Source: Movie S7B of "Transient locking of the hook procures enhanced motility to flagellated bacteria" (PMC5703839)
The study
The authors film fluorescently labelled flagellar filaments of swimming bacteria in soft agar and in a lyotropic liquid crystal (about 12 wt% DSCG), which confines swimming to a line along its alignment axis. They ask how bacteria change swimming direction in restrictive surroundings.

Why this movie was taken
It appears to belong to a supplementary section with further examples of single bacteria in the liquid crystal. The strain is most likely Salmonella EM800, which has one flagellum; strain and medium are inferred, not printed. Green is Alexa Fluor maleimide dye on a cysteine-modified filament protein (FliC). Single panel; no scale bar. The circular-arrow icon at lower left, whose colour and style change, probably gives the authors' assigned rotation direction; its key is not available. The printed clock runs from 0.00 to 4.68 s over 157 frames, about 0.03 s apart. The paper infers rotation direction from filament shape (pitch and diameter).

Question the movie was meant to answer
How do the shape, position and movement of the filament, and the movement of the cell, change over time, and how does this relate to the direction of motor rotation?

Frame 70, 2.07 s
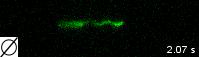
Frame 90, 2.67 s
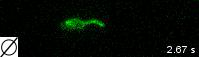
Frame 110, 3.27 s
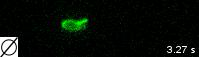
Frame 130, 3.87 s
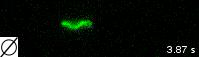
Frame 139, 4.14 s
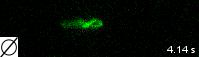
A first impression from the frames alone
The filament turns over along its own cell twice, forward and then back, and ends at the pole where it started. The frames show the proximal filament moving forward over the body. The free end is then drawn along the body to the leading pole at about 3.8 s, while a second bend leaves the rear pole and hauls that free end back. The cell is nearly stalled for most of this time and later advances in its original direction. The background mentions changes of swimming direction, not a there-and-back turnover with no net reversal. Inference: a motor switch in this medium can be largely absorbed by rearranging the filament, giving a pause of about 2 s instead of a reversal or tumble. An unresolved motor pause or several switches are also possible.

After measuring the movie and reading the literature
Bacterium's tail flips forward, then back again
In one filmed bacterium the single tail filament folds forward over the cell and is then drawn back to where it began, so the cell pauses for about two seconds and swims on the same way; the paper's supplement already describes this as a rare "full turn".

Two parts of the first reader's account cannot be tested here: what drives the fold, since no hook is visible, and whether the filament's base turned back or carried on round, since the movie is a 2D projection.

The observation itself is real, as one event in one cell. The cell swims left with its filament behind it at a steady 12.3 px/s and constant overall length. At frame 70 it stalls. A bend appears near the filament's base and travels forward over the body to the leading pole by about frame 94, drawing the free end after it. The free end slides over the body and reaches the leading pole at about frame 128 (3.8 s). By then a second bend has emerged behind the rear pole; it grows backwards and pulls the free end off the front pole and out to the rear by frame 147. The cell then resumes its original direction at 11.2 px/s, with the bright band that marks the base at the same place, 20 px behind the front.

The kymograph is continuous and no frames are repeated. Total signal rises about 16% in mid-event, which I did not expect, but falls as the rear strand grows, so a second filament is unlikely.

The filament's form changes. Its pitch falls from 17.5 to 9.0 px, in 9 of 9 settled frames and under all seven fit settings (9.0-9.5 px), though the fit is weaker than before the event. That is about 1.1 um, within the paper's clockwise curly 1 group, and agrees with the movie's icon. One switch to clockwise is therefore enough to explain the event; unseen extra switches are not excluded.

Of five other movies opened, one, S7A, shows a full turn. S2A and S2B show single folds with reversal, S3A a brief deflection, S3C one reversal and one deflection.

The source paper reports the event: supplement S3 describes seven full turns, cites S7A and S7B, and counts them as case B. None of the figures viewed shows one. What remains is small. Case B includes a return to counterclockwise rotation, yet this example ends curly, while S7A returns to counterclockwise: 1 of 2 each way. The finding is ordinary for this paper and is scored low.

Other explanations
(a) True there-and-back: the base turns half way, then reverses sense. For: apparent opposite curvature of the two bends. Against: the authors call it a full turn; no rotation phase is annotated between. 40%; a 2D movie cannot decide.
(b) Several switches during the 2.1 s stop, unresolved at 0.03 s per frame. For: the stop is long beside S2A (icon blank for 13 frames); case B requires a switch back. Against: one switch suffices, and the end state is curly/CW. 25-30%; overlaps with (a).
(c) Passive elastic, hydrodynamic or polymorphic bending drives the fold, not a rigid hook. Against, from the authors: 180 and 360 degrees exceed the 90-degree polymorphic bend, and some switches give no bend. Not tested here; about 25%, compatible with the same geometry.
(d) A second filament makes the rear strand. Against: EM800 has one flagellum (strain inferred for this movie), the front strand empties as the rear loop grows, signal falls then. The 16% mid-event rise is a weak point for it. Under 5%.
(e) Focus, drift or splice artefact. Against: continuous kymograph, no repeated frames. Under 2%.

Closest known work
PMC5703839 (source, opened): same movie, same event, reported as a full turn; differs from the first reader's wording in calling it about 360 degrees, not forward and back. Left over: the CW/curly ending of this example, shown by the movie's own icon but not discussed. PMC7326100 (opened by keyword, no match for hook, 360 or flip; abstract seen): E. coli reversal without motor switching; direction reverses, so it differs. PMC11853445 (opened by keyword, no passage on a full turn found): review of swimming states. PMC9374775 (not opened; title of a correction): bundle pushing, pulling or coiling around the body. PMC7522084 (not opened; abstract): forward and backward swimming in E. coli.

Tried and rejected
A first pitch fit with a linear background gave 31 px after the event with wide scatter; replaced by a quadratic background, which gives 9.0 px, and checked with 7 settings and frame by frame. Frame 147, while the filament is still opening, fits 20 px. The sense of the two bends was read from smoothed frames and left undecided. Constant total signal was expected and not found: it rises about 16% mid-event, then falls. Handedness cannot be read from a projection. The pitch after S7A's turn was not measured (other bright material overlaps).

